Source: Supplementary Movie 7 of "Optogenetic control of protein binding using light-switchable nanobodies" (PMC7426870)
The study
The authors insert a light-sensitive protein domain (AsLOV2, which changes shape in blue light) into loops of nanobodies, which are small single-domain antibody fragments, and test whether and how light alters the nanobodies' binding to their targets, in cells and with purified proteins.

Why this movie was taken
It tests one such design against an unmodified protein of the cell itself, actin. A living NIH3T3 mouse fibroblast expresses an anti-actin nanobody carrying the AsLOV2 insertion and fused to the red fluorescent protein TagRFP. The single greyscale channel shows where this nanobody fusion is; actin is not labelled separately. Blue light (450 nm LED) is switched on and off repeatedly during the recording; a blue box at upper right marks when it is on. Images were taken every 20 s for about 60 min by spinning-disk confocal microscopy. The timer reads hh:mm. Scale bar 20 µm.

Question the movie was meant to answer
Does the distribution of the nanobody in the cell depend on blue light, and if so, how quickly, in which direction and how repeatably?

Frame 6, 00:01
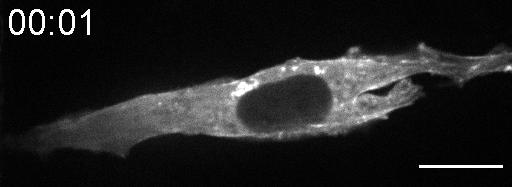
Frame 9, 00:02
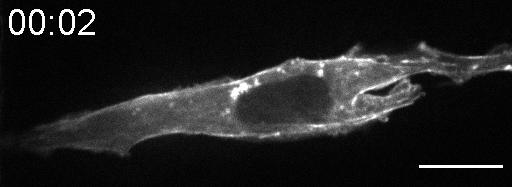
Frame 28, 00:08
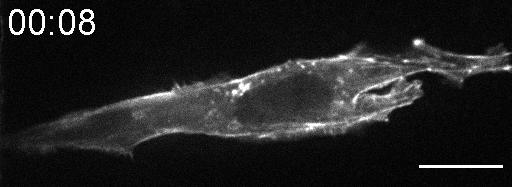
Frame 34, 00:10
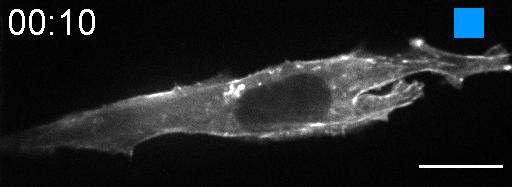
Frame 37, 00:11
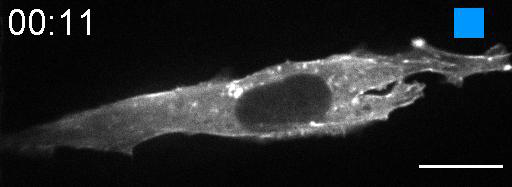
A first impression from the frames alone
The nanobody leaves actin in light more slowly than it rebinds in darkness, which one-step AsLOV2 switching cannot explain. The earlier notes measured rebinding with a time constant of 47-58 s and release with 80-90 s plus a tail, and the frames show haze and edges still changing 2-4 min after light-on. In a simple two-state photocycle, approach to the lit balance runs at the photoactivation rate plus the dark-reversion rate, so at any light dose it must be at least as fast as dark reversion. Slower release therefore argues against weak photoactivation as the whole cause, which the notes left open. A second slow step is implied. It could be lit-state dissociation lasting about a minute, repeated rebinding in dense actin, or actin holding the loop closed so that the bound AsLOV2 resists undocking. The last would be allosteric protection of the photoswitch by its own target. The step itself is inference from two releases and three rebindings in one cell.

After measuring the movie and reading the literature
Nanobody leaves actin slowly after light-on
In one cell, both of two blue-light releases of the engineered nanobody from actin took about two minutes, somewhat longer than its three returns in darkness, but a second movie of apparently the same cell shows the opposite order, and the cause of the slowness was not tested.

Two things count against this finding and come first. The only other actin movie, apparently of the same cell, shows the opposite order; and no experiment available here tests a mechanism.

In darkness the nanobody decorates cortical actin and bundles; in blue light it spreads through the cytosol. The reader saw it leave more slowly than it returns and inferred a second slow step.

The movie cannot be read directly. Frames are contrast-scaled separately, and noise gain implies that the cell brightens 1.56x and 1.79x within one frame of light-on. Blue-light recovery of dark-state TagRFP is the likely cause, but I found no measurement of it. Simple readouts disagree: 6 of 9 give slower release, 3 of 9 do not, including the gain-corrected cytosol.

I then described each frame as a mixture of local lit and dark patterns, which cancels brightness apart from one constant. At its estimated value both releases take about 144 s and the three rebindings 79-88 s. The order, 2 of 2 against 3 of 3, holds for all windows tried at 0.8-0.9, with ratios down to 1.1, and is lost or reversed at 0.5-0.6. My synthetic control used a wrong constant and shows only this sensitivity.

In Movie 8 half the cell is lit, then the other half. Release is slow in 2 of 2 events, but the single rebinding is slower still, 180-890 s depending on the constant. Shared free nanobody and stray light confound it. The order therefore belongs to one recording.

The reader's algebra is sound: weak activation cannot make a two-state cycle relax more slowly in light than it reverts in dark. A control supports fast switching: LaM8-AK74 redistributes within one lit frame and returns in roughly 20-30 s in 2 regions, as does the n=10 mean of Fig. 2d; a third region gave no clear fast response. The actin fusion carries a longer LOV in another loop, so the control may not transfer.

Seen: slow release in one cell. Inferred: a slow step after photoswitching, such as dissociation, rebinding or escape from dense actin. A related monobody has off-rates of 0.01 (dark) to 0.21 (lit) per s; the lit values of related fusions are fast, which counts against a simple off-rate account. Protection of the switch by actin is untested and not favoured.

The paper plots the trace (Fig. 5d) and reports steady state within about 2 min without comparing directions. That plot looks proportional to scaled values and should be checked against raw images. FRAP in constant light and dark, a dose series and raw data from several cells would decide it.

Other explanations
1. Readout artefact (per-frame scaling, TagRFP photochromism, out-of-plane cortex, drift). For: gain-only correction abolishes the order, 3 of 9 simple readouts fail, and low kappa reverses it. Against: order holds in every template fit at kappa 0.8-0.9. About 0.35 for most of the difference.
2. Weak photoactivation. The algebra is right for a linear two-state cycle: relaxation in light is kphoto + krev, never slower than dark reversion. AK74's one-frame response also speaks against it. About 0.05; it survives if the lamp was unsteady in this run, which is not recorded.
3. Allosteric protection of the switch by actin. Predicts slow release, as do ordinary off-rates and trapping; no test made. About 0.06.
4. Rebinding or diffusion trapping in dense actin. Not separable from intrinsic off-rate without FRAP; about 0.25, as part of the best explanation.
5. Light blocks capture of free nanobody while bound molecules leave at a nearly unchanged rate. Cannot be tested because out-of-focus cortex contaminates the free signal.
6. Slow changes of actin or cell shape supply the tail. Possible: longer plateau windows lengthen the first release to 191 s at kappa 0.9.

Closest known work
Nearest: PMC7426870 (source, opened): same recording and plot, reversible in about 2 min; also fast release and slower rebinding for LaM8-GG15. Not stated there: a direction comparison for the actin fusion. What is left as new is only that comparison, in one cell and not repeated.
PMC7427095 (opened, passages): companion AsLOV2 monobody with measured on- and off-rates in both states (koff 0.01 dark, 0.21 lit per s). Same principle that binding rates set kinetics; different scaffold and target.
PMC3867380 (opened, passages): wild-type AsLOV2 dark reversion, about 55 s at room temperature as derived from reported fold changes; no target.
PMC4169462 (opened, passages): fluorophore photoswitching distorts time-lapse/FRAP kinetics; no TagRFP data in the passages read.
PMC6992714 and PMC5920084 (abstracts only, not opened): near-infrared controlled intrabodies; F-actin Affimers without light control.
No paper on target-bound protection of AsLOV2 in an actin nanobody was found; the search covers titles and abstracts only.

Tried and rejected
Single-region and ratio traces: inconsistent (37-490 s) and nonlinear in bound fraction; 6 of 9 support the order, 3 of 9 do not. Gain-only raw reconstruction: contaminated by the one-frame jump and slow dark decline. Movie 1 single-region fits: motion and saturation, errors often as large as values. Lit/dark off-rate ratio from free fractions: abandoned because of out-of-focus cortex. Synthetic control run with mis-set kappa, so not a validation. First gain table printed nothing, rerun as a check. Four searches and readings found no direct measurement of TagRFP brightening by 450 nm light.

